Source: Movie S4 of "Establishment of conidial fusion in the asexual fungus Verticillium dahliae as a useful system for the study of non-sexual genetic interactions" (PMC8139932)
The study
The authors incubate conidia (asexual spores) of this asexual plant-pathogenic fungus in water without nutrients, and use live imaging to study how conidia and germlings (germinated conidia) interact. Two kinds of outgrowth are considered: germ tubes, and conidial anastomosis tubes (CATs), thinner tubes that can connect cells. Before any connection, the two cannot always be told apart by shape.

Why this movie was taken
It belongs to a time-lapse set describing how CATs form. All cells are one strain, Ls.17, expressing histone H1-mCherry, so this is a self-pairing. Red marks nuclei; the grey image shows cell outlines. There is no cytoplasmic or membrane marker. Single panel, widefield epifluorescence microscope. The printed clock runs from 00:00:00 to 01:40:00 h over 11 frames, about 10 min apart. No scale bar is visible in the frames supplied. Time zero is the start of the clip, not of incubation.

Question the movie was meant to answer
How do the outgrowths of neighbouring germlings of the same strain change over time, and from which parts of the cells does any new growth arise?

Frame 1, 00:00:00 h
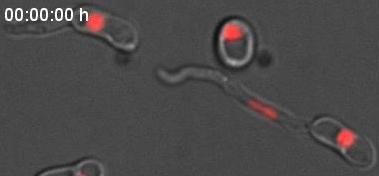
Conidia of Verticillium dahliae are living here on stored reserves, since the water supplies no nutrients, and several have already broken polarity and sent out tubes. Such tubes grow in fungi by delivering secretory vesicles to a tip where membrane and wall are added. A germ tube explores for food or a host, whereas a CAT can meet another cell and fuse with it, joining their cytoplasm. The movie asks where neighbours of the same strain start new growth, and whether it brings them together.

The most advanced germling has a long tube that bends and becomes wavy toward its tip. H1-mCherry marks one round nucleus in its conidium and a second, stretched along the tube. Conidia typically start with one nucleus, so a mitosis and nuclear migration probably preceded the clip; the stretching suggests confinement or movement within the narrow tube. A second germling keeps its visible nucleus in the conidium near the base of its own tube, and a third is only partly in view. The oval conidium beside the long tube has one nucleus and no visible outgrowth.

The long tube passes close to this conidium, but no connection is evident. Its shape alone cannot identify it as germ tube or CAT, and without a cytoplasmic marker, fusion could not be confirmed by closeness.

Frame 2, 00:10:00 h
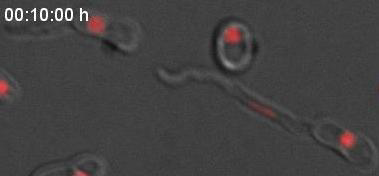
The germlings made little or no visible growth in these ten minutes. The long tube ends where it did before, with the same wavy tip, so its tip is either paused or extending too slowly to show here. The oval conidium beside it still has one nucleus and no outgrowth, and neither cell has visibly started a new tube toward the other.

The stretched nucleus has kept its place and its elongated form in the long tube. This favours confinement by the narrow tube over rapid migration, though slow movement remains possible. Its H1-mCherry signal is weaker, but the outlines have also softened, so a focus change or bleaching is likelier than chromatin loss.

The rounded end of another cell, with its own nucleus, now lies at the edge of the field below the second germling's tube. No tube links it to the cells already in view, so it probably drifted in, adding a possible partner rather than new growth.

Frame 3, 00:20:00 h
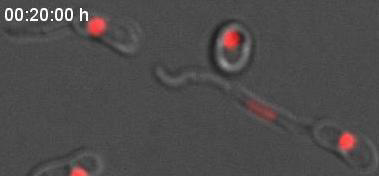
The long germling's tip is probably growing again, but slowly. The last bend of its tube stays fixed, while the short piece beyond it looks about a quarter longer than at time zero and curves more toward the second germling's conidium. Focus has changed too, so the gain is near the limit of what can be trusted. Tip growth this slow would fit a cell adding wall from limited stored reserves, though the frames cannot show the cause. The turn could be an early response to the neighbour or simply more of the tube's waviness.

The H1-mCherry signal has brightened again in the conidial nuclei, and the stretched nucleus also looks broader and clearer. This points to focus or exposure for most of the earlier dimming. That nucleus lies almost where it was, so any movement along the tube is a slow creep rather than rapid migration.

The oval conidium remains ungerminated with one nucleus. The dark loose body that lay beside it at the start now overlies the cell next to its nucleus, so it is a drifting particle and not part of the conidium. The cell at the field edge has gone without leaving a tube behind, consistent with a loose cell drifting past.

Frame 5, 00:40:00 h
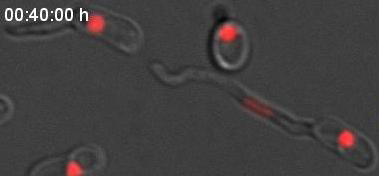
The long germling is extending its tip toward the second germling. Its last bend and its conidium have hardly moved, yet the piece of tube beyond the bend is longer than at 20 minutes and the gap to the second germling's conidium has narrowed. Growth is therefore polarised at the tip and not a drift of the whole cell. It brings the tube toward the blunt pole of a neighbour, the pole opposite that neighbour's own tube, but direction alone cannot prove attraction.

The stretched nucleus has also crept forward, by roughly a fifth of its own length relative to the tube base. Nuclei in growing fungal tubes commonly follow the tip on microtubules and motors, which would fit this slow advance, although neither is marked here. The nucleus in the conidium stays behind.

The oval conidium is still ungerminated. The dark body now at its pole is probably the same loose particle that lay beside it at the start and over it at 20 minutes, so it is not a young tube. The single nucleus has shifted a little back toward that pole, near where it lay at time zero, and so gives no sign of germination. No contact between cells is evident. Another cell has appeared at the field edge, unconnected, and probably drifted in.

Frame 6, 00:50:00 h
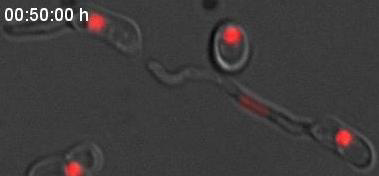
The long germling's tip is still growing toward the second germling's conidium. Its last bend and the base of its tube have kept their places to within a very small shift, so drift does not explain the approach. The piece of tube beyond the bend is now nearly twice as long as at time zero, a gain of about one tube width in 50 minutes. A narrow gap remains. The conidial pole facing the tip is still blunt, with no convincing outgrowth, so up to this point the visible closing growth comes from the tube.

The stretched nucleus has advanced again within the tube and now lies more than a third of its own length ahead of its starting position. Slow nuclear advance alongside tip growth fits transport that keeps a nucleus at some distance behind the growing end, though the cause is not visible. The conidial nucleus of this germling has made no comparable move.

The oval conidium remains ungerminated. The dark particle has left its wall and lies clear near the field edge. The unconnected cell at the other edge has gone.

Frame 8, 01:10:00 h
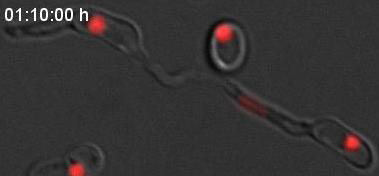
The two germlings have met. A faint taper already ran from the second germling's conidium to the waiting tip at 60 minutes, and at 70 minutes this pole, opposite its own tube, narrows into a neck whose outline continues into the long tube. At 50 minutes the pole was blunt. The tube's bends have barely moved, so most of the last closing growth probably comes from the conidium, although a small tip extension is possible and sharper focus helps reveal the neck.

New growth placed exactly opposite an approaching tip suggests local signalling. In Neurospora crassa, germlings sense each other and redirect growth through CATs (PMC4238974), so this is probably a CAT meeting a short induced outgrowth, but no signal is visible here. Contact is likely; wall opening and cytoplasmic mixing are unproven.

The stretched nucleus moved further toward the tip up to 60 minutes, then slipped back slightly, so its advance has paused around the time of contact. It remains well short of the link. The long germling's conidial nucleus has started to move the other way, away from the tube base. The thick tube's two walls now seem to converge beyond the stretched nucleus, where the thinner stretch begins. The oval conidium remains ungerminated.

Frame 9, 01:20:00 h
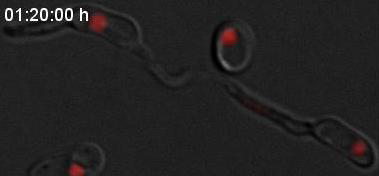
The new link between the second germling's conidium and the long germling's tube has persisted for another ten minutes. The conidial pole still tapers into a narrow neck in line with the tube tip, which weakens the idea that sharper focus alone produced it. The conidium has shifted slightly away from the tube, yet the neck still spans the gap and looks a little longer, so the join is holding and the neck has probably grown or stretched. In other fungi, adhesion, wall breakdown and membrane merger follow contact (PMC5937734); none of these steps can be resolved here, and the faint join could still hold a wall.

No nucleus has entered the neck. The stretched nucleus is faint but lies in about the same stretch of tube. The long germling's conidial nucleus has moved again, by about a third of its own diameter, away from the tube base, while its cell outline stays nearly still. This is movement within the cell. H1-mCherry is dimmer in all nuclei as the whole image darkens, so this is not chromatin loss.

The oval conidium, still ungerminated, has shifted sideways with its nucleus while the adjacent tube stayed put, so it is probably loose and not attached to that tube.

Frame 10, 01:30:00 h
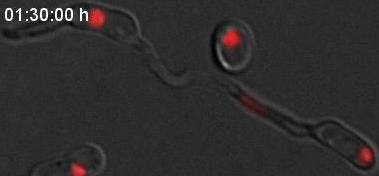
The join between the second germling's conidium and the long germling's tube now reads as one smooth, narrow bridge, with paired outlines running from the conidial pole into the curved tube. The bridge is also longer: the second germling has moved back from its partner, yet the link has not broken. This supports real attachment. The bridge may be growing and pushing the cells apart, or the cells may be moving apart and stretching it; the frames cannot tell these apart. The smoother outline could come from wall remodelling at the join, but the image is also sharper and brighter, so an open pore remains unproven.

The long germling's conidial nucleus has moved further from the tube base and now lies against the far pole. It moved more than its cell outline did, so this is movement within the cell, perhaps by cytoskeletal pulling or a shift in cytoplasm or vacuoles. It moves away from the bridge, so it gives no evidence of nuclear exchange.

The stretched nucleus no longer advances along its tube. H1-mCherry has brightened in most nuclei, again fitting an imaging change. The oval conidium remains ungerminated and unconnected.

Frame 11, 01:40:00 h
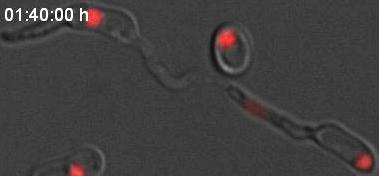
The link between the second germling's conidium and the wavy tube end persists to the end of the clip, about forty minutes after it first appeared. The partners have moved slightly farther apart again and the bridge still spans them, so attachment survives a total lengthening of about one thin-tube width since 70 minutes. Whether growth or stretching supplies that length is not visible. The partners' contributions differ: the long germling's tube approached first, while the late new growth probably arose from the conidial pole opposite the second germling's own tube.

The long germling's thicker tube ends in a clearly rounded outline just beyond the stretched nucleus, with only a faint, thinner stretch leading to the bridge. A thin CAT may therefore have grown from the end of a thicker germ tube; in Fusarium oxysporum, CATs are thinner than germ tubes and can arise from their tips (PMC5937734). A septum or focus could also create this outline, but a closed look need not block passage: in another movie of this set, a similar tube end lies on the path of a nucleus that migrates through a CAT.

The conidial nucleus has stopped at the far pole. The stretched nucleus shifts slightly with its germling, and no nucleus enters the bridge. The oval conidium remains ungerminated. Attachment is likely, but fusion remains unproven.

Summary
Starved conidia of one strain rebuild cell polarity on stored reserves, and their outgrowths can join neighbouring cells. At 00:00 the long germling already had a thick tube ending in a thinner, wavy stretch, while the oval conidium had not germinated.

Between 00:00 and 00:50 the last bend barely moved, yet the tube beyond it nearly doubled in length and came to face the second germling's conidium, so slow tip growth closed most of this gap. Over the same time the stretched nucleus crept toward the tip. A narrow gap remained at 00:50. By 01:00 a faint taper joined the conidial pole to the tip, and by 01:10 it was a short neck. The link persisted to 01:40 and lengthened as the two germlings moved slightly apart.

Homing by signals between cells is known in Neurospora crassa (PMC4238974) and fits this late, local response, but no signal is visible here. H1-mCherry showed no mitosis and no nucleus entering the bridge. Attachment is likely; cytoplasmic fusion is unproven.

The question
The movie answers this partly. One outgrowth, the thin wavy stretch, continues from the end of the long germling's thicker tube. It was present at 00:00, so its origin was not filmed, but its extension beyond the last bend shows between 00:00 and 00:50. The other outgrowth probably arises directly from the second germling's conidium, at the pole opposite its tube: that pole is blunt at 00:50, tapers faintly at 01:00 and forms a neck from 01:10. The two probably form a CAT bridge between a germ tube and a conidium. Variable focus, ten-minute intervals and the lack of a cytoplasmic or membrane marker leave the exact meeting point and fusion unresolved.

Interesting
First, the long germling's two nuclei move in opposite directions and at different times. The stretched nucleus advances by more than half its own length up to 01:00, then stops. The conidial nucleus moves about one nuclear diameter to the far pole between 01:00 and 01:30, while its cell outline stays nearly still. Both movements are fairly certain. A link to contact is a guess; motor transport, cytoskeletal pulling or vacuole expansion could drive them. Vacuole and microtubule markers, with unpaired germlings as controls, would test it.

Second, the thick tube comes to look closed beyond the stretched nucleus, from about 01:10 and most clearly at 01:40, with only a faint thread leading onward. A septum, withdrawn cytoplasm or a narrow CAT base could hold the nucleus back. Confidence is low, because focus could create this outline and, in another movie of this set, a similar tube end lies on the path of a nucleus migrating through a CAT. Wall staining, a membrane marker and z-stacks would distinguish these.

Third, the oval conidium stays ungerminated and unconnected beside the tube, while a farther germling responds. Competence to signal may require germination, or this cell may be dormant or less viable. One case makes this tentative. Viability staining and counting links among germinated and ungerminated neighbours would test it.

